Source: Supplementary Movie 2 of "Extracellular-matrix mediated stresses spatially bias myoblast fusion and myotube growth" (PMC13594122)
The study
The authors culture primary muscle progenitors from the hindlimbs of 11-day-old chicken embryos on soft, fibronectin-coated PDMS (15 kPa) while they differentiate from myoblasts to myotubes. They treat the cell layer as a nematic material, meaning rod-like units that locally align, and study how cell orientation, mechanics and fusion are related.

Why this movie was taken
It is part of the basic description of orientation in the culture; no drug treatment is mentioned. It is a single-panel phase-contrast (bright-field) close-up. Red lines show the averaged local orientation of the cells, computed from the image. Markers show topological defects, points where the orientation field is disrupted: magenta dot, comet-shaped (+1/2) defect; yellow triangle, trefoil-shaped (-1/2) defect. The printed clock runs from 00:00 to 18:20 h over 56 frames, consistent with the stated 20 min interval. Whether 00:00 is the start of the whole recording is not stated. Scale bar 100 µm.

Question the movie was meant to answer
How do the local orientation of the cells and the marked defects behave over time?

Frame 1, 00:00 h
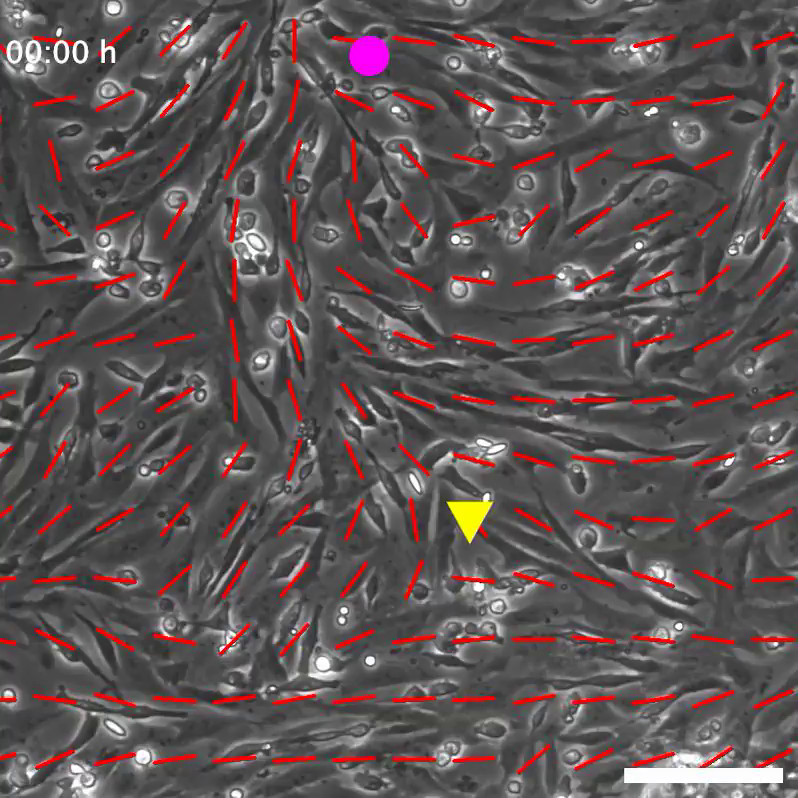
These are chick muscle progenitors, spindle-shaped cells that grip fibronectin through integrins and pull on the soft PDMS with actomyosin. A bipolar myoblast crawls mainly along its long axis, and in a crowded layer neighbours block and reorient one another, so alignment spreads from cell to cell as in a nematic. In muscle cultures generally, myoblasts leave the cell cycle, pair up membrane to membrane and fuse into multinucleated myotubes, so local order probably affects which cells meet, and how. This movie asks how stable that order is, and what happens at the defects where it fails.

The layer is already nearly confluent and divided into aligned domains. Most cells look like single, slender myoblasts; a few long, thin profiles could be early myotubes, but phase contrast does not resolve their nuclei well enough to tell. Broader, flat cells between them may be fibroblasts or spread progenitors, and the round, phase-bright cells could be dividing, loosely attached or dying. A lengthwise stream of cells meets crosswise bands that fan away from its flank. The comet defect lies near the top of this junction, and the trefoil defect lower down, where the lengthwise, oblique and crosswise groups converge and no single direction satisfies all the neighbours.

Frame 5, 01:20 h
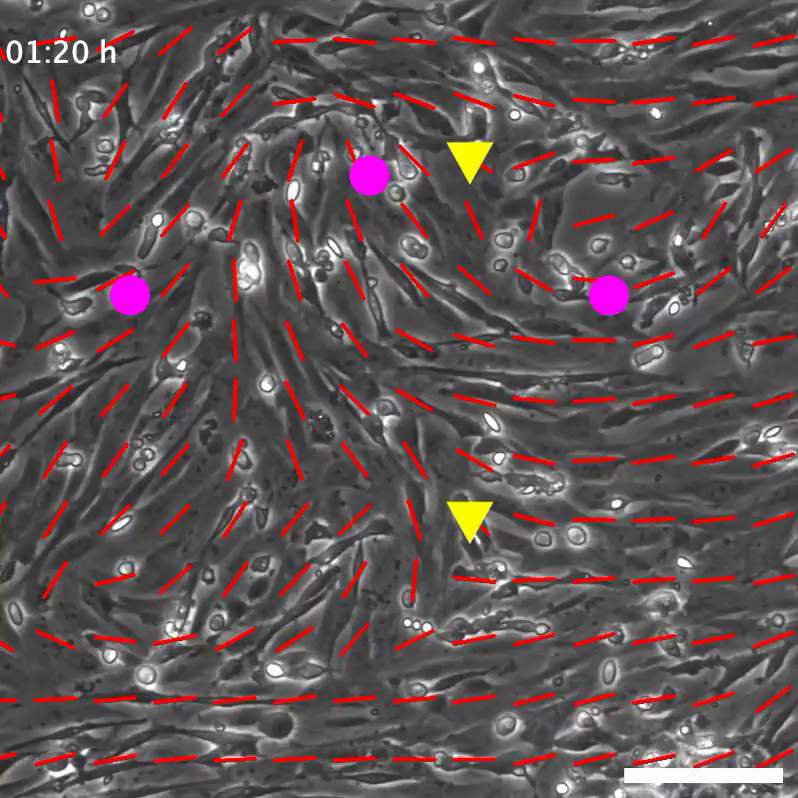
The arch of cells capping the lengthwise stream is pushing back along it, so the comet defect moves toward its own tail. Crosswise cells now cover the former top of the stream, and the arch has come down about 60-75 µm in 80 min, close to 50 µm/h, while the defect marker shifts in one coarse step. A bright cell cluster within the stream hardly moves, so the whole layer is not drifting; cells at the arch probably crawl, turn and pull on neighbours locally. Tailward comet motion is expected when cells pull inward along their axes, and contractile mouse C2C12 myoblast layers show it [PMC10019763], but one defect cannot prove this cause here.

On the stream's left flank, crosswise cells have tilted into a fan. The lower trefoil's marker wandered and returned, because its three domains still meet there. A trefoil and comet are newly marked around a loosely packed patch with broad and round cells. Directions there already wound this way at 00:00, so probably only the marking is new, not the disorder. Another comet now marks the left flank; its persistence is unproven.

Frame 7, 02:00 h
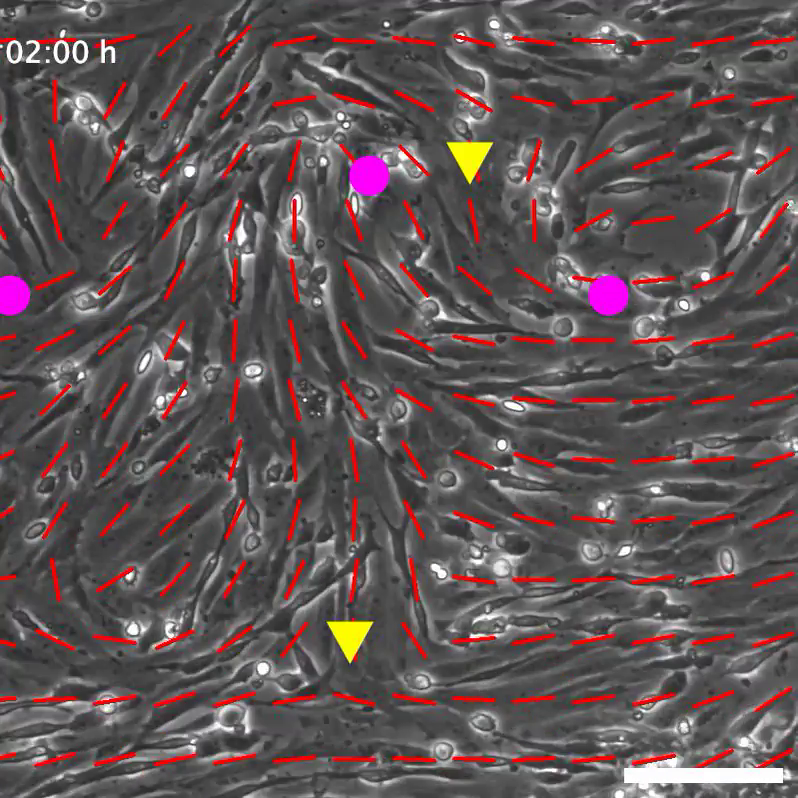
The lengthwise stream is extending toward the crosswise band at its foot, so the lower trefoil now sits where the stream meets that band. Myoblasts that lay obliquely there have swung to nearly lengthwise, and a long forked cell now spans the gap. The marker jumped roughly 100 µm by 01:40 and then stayed, too fast for cells to have carried it. More probably, a modest turn by several neighbours relocated the point where the three domains clash.

The left comet likewise held until 01:40, then jumped about 75 µm outward to the edge of the field as nearby crosswise cells read as oblique, extending the fan. This is rearrangement of the pattern, not a cell track.

The arch has kept descending, by perhaps 15 µm, although the coarse comet marker did not move. The trefoil and comet bordering the loose patch have persisted, so they look more than momentary. I see no clear fusion event.

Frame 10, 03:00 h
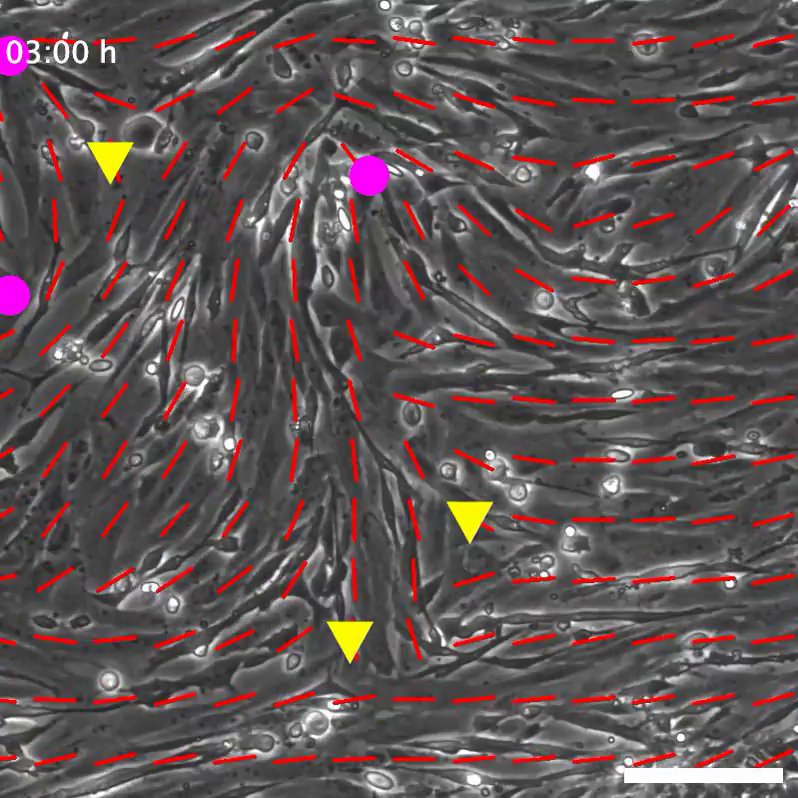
The cells around the loose patch have settled their conflict over direction, erasing the trefoil and comet that bordered it. Their markers disappeared together by 02:20, but directions there still wound as an opposite-charge pair, now about 30-55 µm apart instead of some 80-90 µm at 02:00; by 02:40 no winding remained. The pair therefore closed up as it cancelled, because the short lengthwise group separating its members shrank from both sides. Long myoblasts now curve from the stream into the crosswise band. The few poorly aligned cells between probably turned or were replaced; they need not have travelled.

The capping arch has sharpened into a peak, without further clear descent. Its comet and the lower trefoil stay put, since the same domains still clash there.

A trefoil has held since 02:20 where the left fan meets lengthwise and crosswise groups. Another is marked only at 03:00 on the stream's right flank, among round cells. A comet-like turn lies unmarked between it and the foot trefoil, so these two probably opened together where neighbours meet almost at right angles. They remain provisional, as does the new comet at the upper-left edge.

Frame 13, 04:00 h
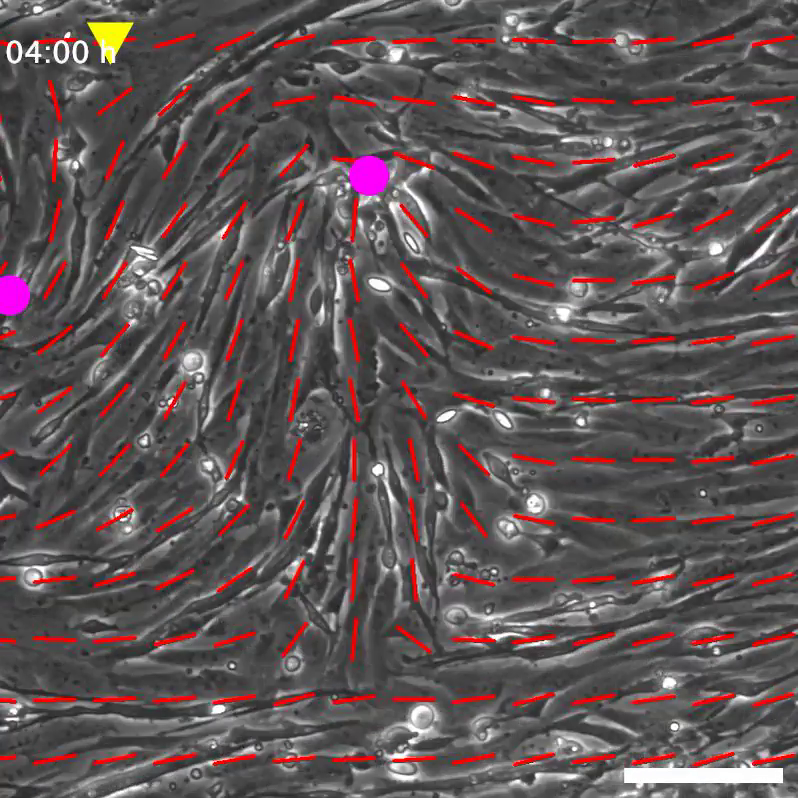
The foot of the stream is left with one clash of directions instead of two. Its trefoil lost its marker by 03:20, when cells at its right corner ran smoothly into the lower band; it was probably cancelled by the unmarked comet just above it. The right-flank trefoil survived, marked until 03:40. By 04:00 its marker was gone, but directions still wound as a trefoil roughly 50-75 µm lower, at the foot. It was therefore not short-lived: it slid downward as the oblique right-flank cells extended their fan and filled in orientations between lengthwise and crosswise. Lengthwise cells now end on the crosswise band between two opposite slants, which is trefoil geometry that the coarse detection missed.

Crosswise cells have again pushed down over the stream by a few tens of micrometres, though the comet marker stayed put. At the upper left, long slender cells now run from the fan over the arch. The trefoil there lost its marker by 03:20 yet kept its winding, and is marked again at 04:00 after drifting higher by probably 25-35 µm; the edge comet is gone by 04:00. This probably reflects local realignment, but fusion or elongation could also lengthen these profiles.

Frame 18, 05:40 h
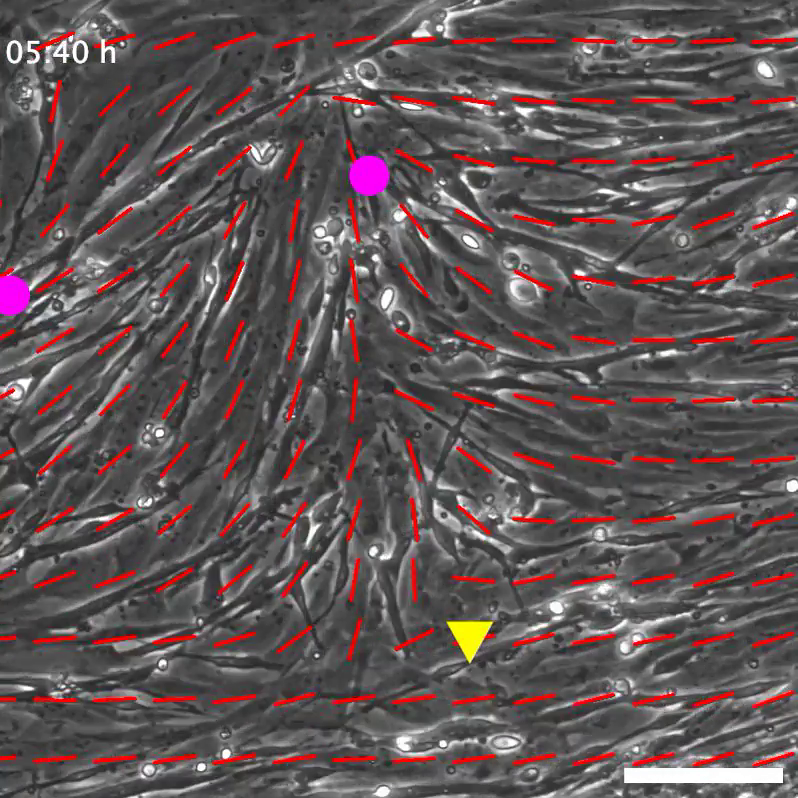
The arch has reversed its descent: lengthwise cells now reach roughly 35-40 µm higher, past the comet's marker, so the marker sits just below the true peak. The averaged direction directly above it had turned from crosswise to steep by 04:40 and largely stayed so. Cells at the arch probably turned into line with the stream or crawled upward along it. This weakens the tailward-motion reading, because a steady inward pull alone would not predict a retreat; the apex may be fluctuating as its neighbours compete.

At the foot, the trefoil's marker returned at 05:00 and held, supporting the view that the clash persisted while undetected. It lies further right because cells at the stream's right corner now read with the opposite slant.

At the upper left, an edge comet appeared by 04:20; it and the trefoil both disappeared by 05:00 as the fan's slanted order spread there, while the lower edge comet persisted. Mid-height on the right flank, cells lean more crosswise, sharpening their boundary with the stream. I see no clear fusion.

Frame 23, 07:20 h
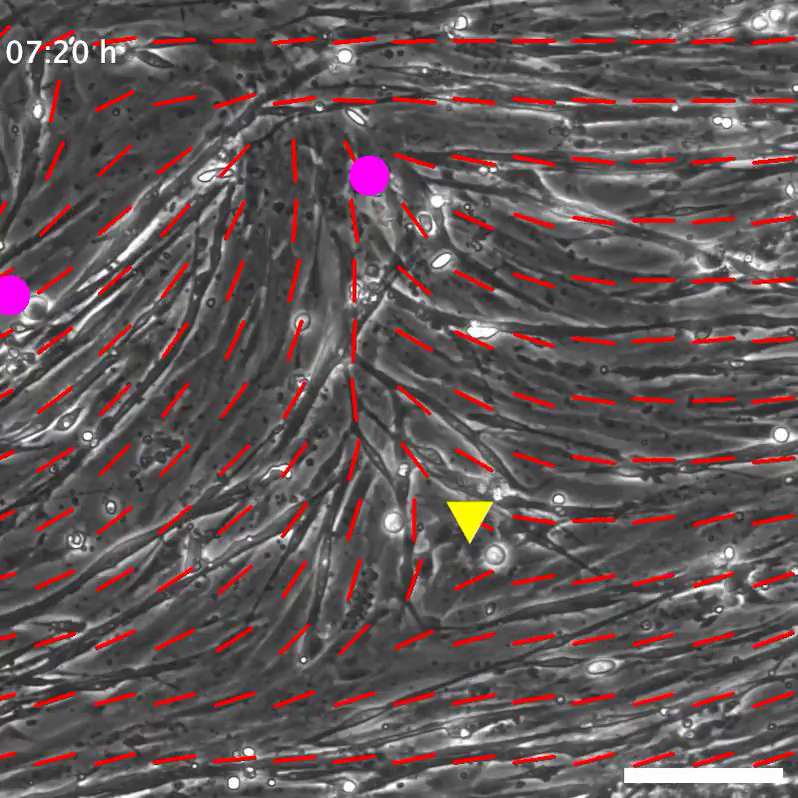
The stream's foot is being absorbed into its neighbours' slant, so the clash of directions has retreated up its right side. The trefoil's marker jumped about 75 µm between 06:00 and 06:20, but the winding itself rose gradually, by roughly 40 µm from 05:40 to 07:20. The jump therefore belongs to the coarse grid; the foot was reoriented steadily, at about 25-30 µm/h. Oblique myoblasts of the left fan now continue through the foot into the lower band, which itself slants more, while right-flank cells converge on the stream's midline with the opposite slant. The trefoil lies where these orders meet.

Dark, branched profiles now connect the stream's midline with its right flank. They could be migrating myoblasts sending out processes or early myotubes, but I see no clear fusion.

The arch no longer shows a clear net advance or retreat, although its cap is flatter and crosswise order reaches farther left above it. Its comet and the left-edge comet persist. The trefoil is closer to the arch comet, about 265 rather than 300 µm away, but a modest shortening does not establish attraction.

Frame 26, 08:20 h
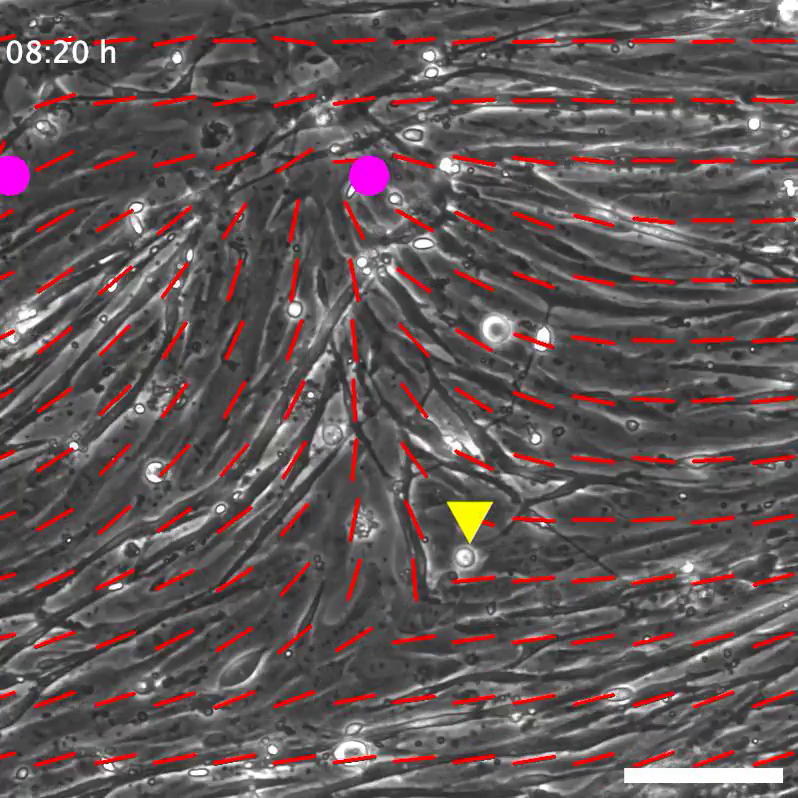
The crosswise layer is winning back the cap of the lengthwise stream. Steep order persisted there at 07:40, tilted by 08:00 and was crosswise or strongly oblique by 08:20, with long dark cells now bridging the cap. The apex is roughly 30 µm lower while its comet marker stays fixed, so this second reversal supports a fluctuating boundary more than one-way propulsion. Cells there probably turn or slide across the stream's ends.

At the upper left, the last steep cells have also come into shallow alignment. The left-edge comet jumped about 75 µm toward that corner by 07:40, then held; this could be relocation or replacement of one defect by another.

The stream's right foot has partly resisted absorption: branched cells reach down lengthwise and now meet more nearly crosswise neighbours at almost a right angle, which helps explain the trefoil's persistence. A newly rounded cell on the right flank may be entering mitosis or detaching. I see no clear fusion.

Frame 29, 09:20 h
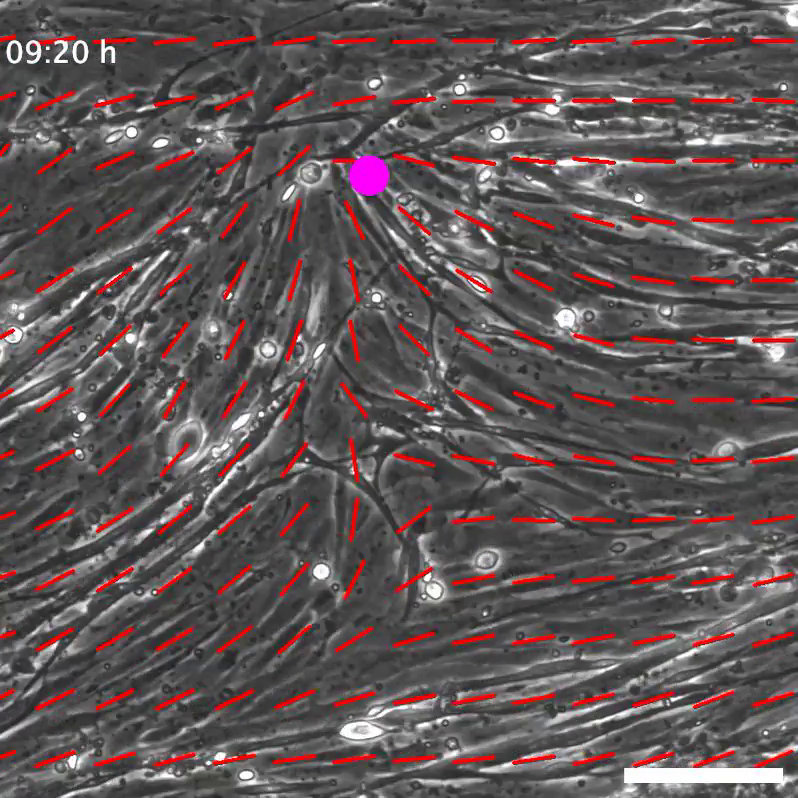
The left fan and the right flank are squeezing the lower stream from both sides, and its lengthwise order has broken at mid-height. Shallow right-flank order has reached the midline there, beginning by 09:00. Directions now wind as an extra trefoil about 140 µm below the cap comet and, roughly 40 µm lower, as an extra comet where the short lower stretch of lengthwise cells begins. Neither is marked; such an opposite-charge pair needs only local turning. Dark branched cells arch from the left fan across the midline into the right foot, so process extension and turning may be relaying the slant.

The right foot flipped from near-lengthwise to the left fan's slant by 09:20, and the foot trefoil's marker vanished with that flip. Its winding persists within about 25 µm of its former place, so coarse detection probably missed it, as happened at the foot before.

At the cap, steep order returned at 08:40 and 09:00, then tilted again by 09:20 while the comet marker stayed put. These repeated reversals further favour a fluctuating boundary. The left-edge comet disappeared by 08:40, leaving smoothly slanted order there, although its defect could simply have left the field. I see no clear fusion.

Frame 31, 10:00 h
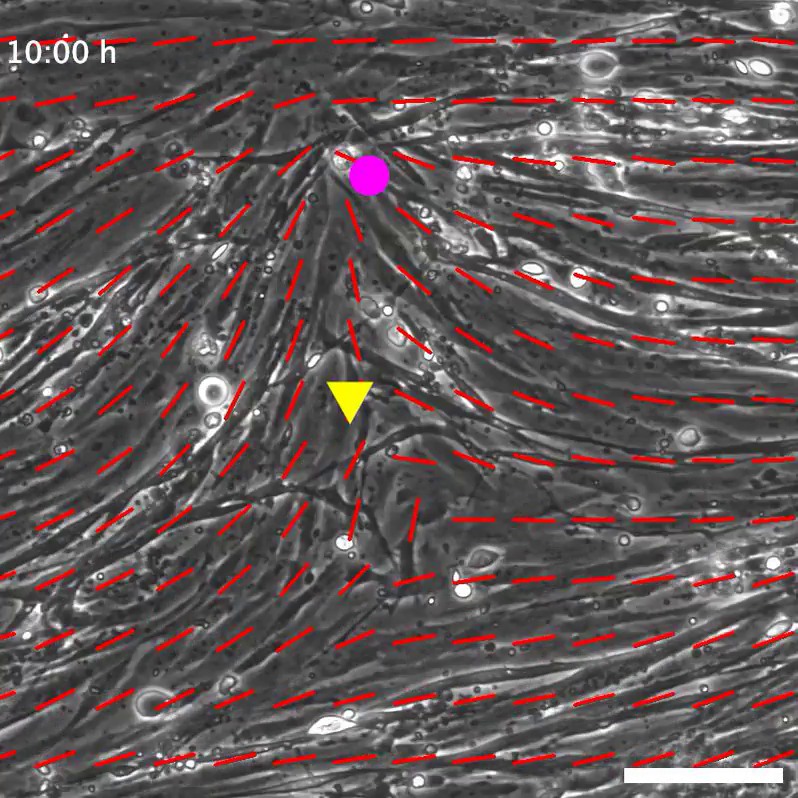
The shallow order of the right flank and the steep order of the left fan now meet directly along the midline, and the clash of directions has been handed up into the lengthwise stream. At 09:40 the stream still held two trefoils with a comet between them. By 10:00 that comet and the foot trefoil no longer wind clearly, so they have probably cancelled, leaving the upper trefoil as the one now marked, about 135 µm below the cap comet. This relay lets the trefoil's position change without any cells or defect travelling the whole way, so attraction to the comet remains unproven. Midline cells below mid-height read toward the right flank's slant at 09:40, then swung to the left fan's by 10:00, a small turn along a nearly right-angled boundary.

The right foot had recovered a near-lengthwise reading by 09:40 and kept it, so its flip at 09:20 was transient, not lasting absorption.

Broad, flat cells lie beside the clash, while dark, branched profiles bridge the left fan and right flank. Weakly elongated cells probably give little directional guidance, letting these few processes tip the local average. The cap stays oblique without clear net advance, and I see no clear fusion.

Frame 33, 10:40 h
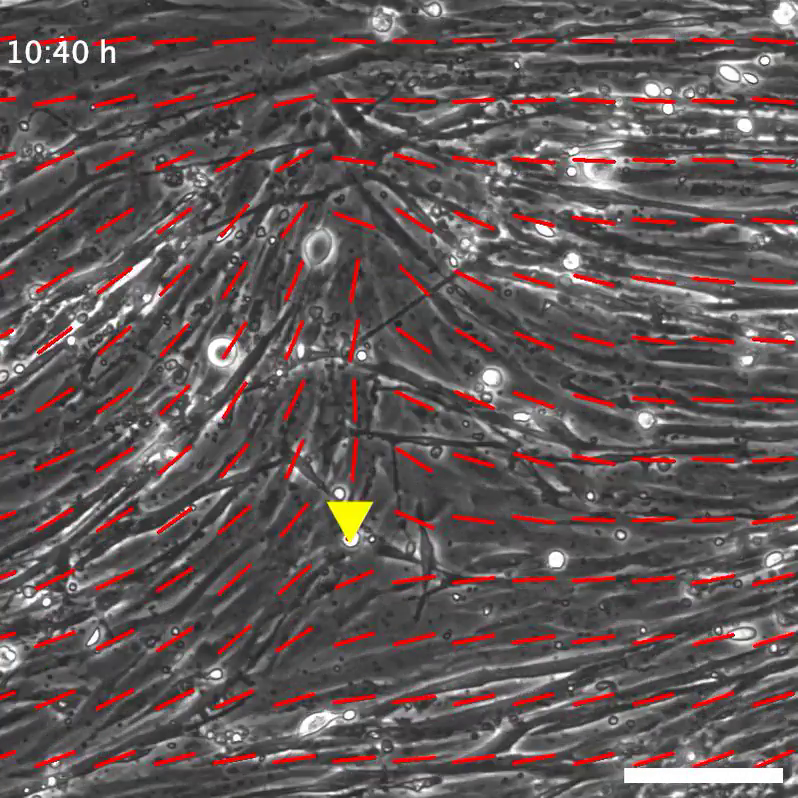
The stream again holds two clashes of directions, and the marked one is now at its foot. At 10:20 and 10:40 directions along the midline wind as an upper trefoil, a comet and a foot trefoil. The trefoil marker dropped about 75 µm by 10:40, so it has probably switched from one trefoil to the other rather than followed a moving defect. Midline cells regained lengthwise order between them, while the right flank took over the foot's right corner. That corner lost its lengthwise reading by 10:20, so its recovery did not last. Small turns again seem sufficient, and the switch says nothing about attraction to the arch.

At the cap, long dark cells from the left fan and right flank now meet in a low arch, with crosswise-to-oblique order beneath it where cells were steep at 10:20. The comet marker disappeared, but surrounding directions still wind as a comet, about 15-20 µm lower than at 10:20. The comet is thus displaced tailward with missed detection, not annihilated. A newly rounded cell just below the arch, perhaps mitotic or detaching, may have weakened local guidance. I see no clear fusion.

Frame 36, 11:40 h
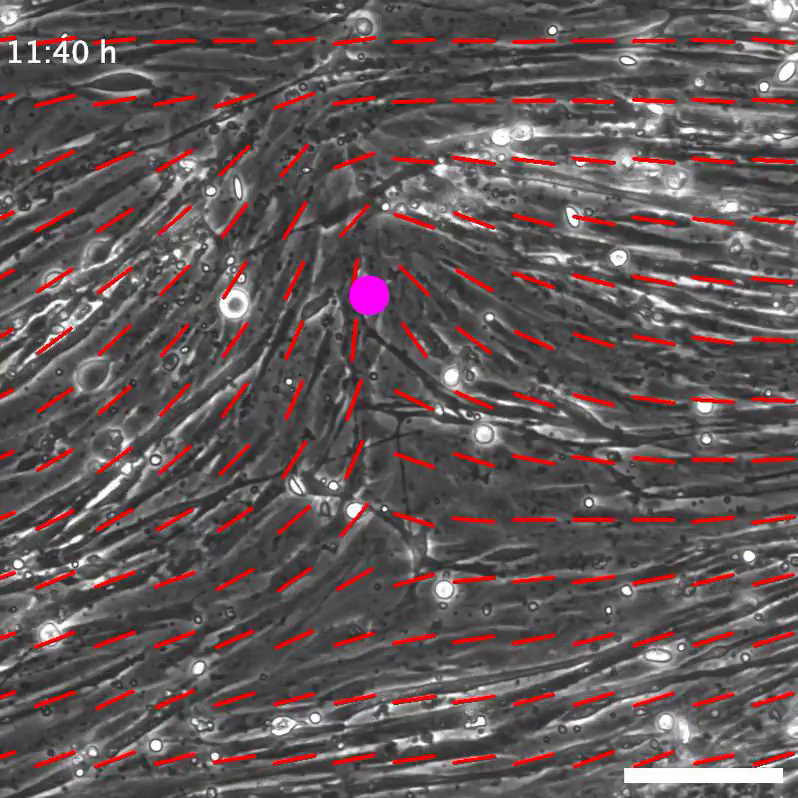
The left fan is bending over the cap of the lengthwise stream, shortening it from above. At 11:00 the cap comet still wound about as low as at 10:40, although its marker had returned higher; it rose perhaps 15 µm by 11:20 as the cap cells steepened. By 11:40 upper-left cells have steepened and curve into the crosswise layer, joined by a long dark profile across the cap. The comet has dropped roughly 40 µm in 20 min, less than the 75 µm step of its marker. Turning cells probably tipped the average; they need not have travelled with it.

By 11:20 the foot trefoil had lost its marker, when the right foot briefly read lengthwise, but it still wound there. Now the foot is oblique and the clearest trefoil winding lies inside the stream, about 80-85 µm below the comet. At a finer scale a comet and the foot trefoil still wind below it. The upper trefoil has therefore probably opened afresh by local turning, so its closeness to the arch comet is not evidence of attraction.

The rounded cell under the arch was gone by 11:00, its fate unclear. I see no clear fusion.

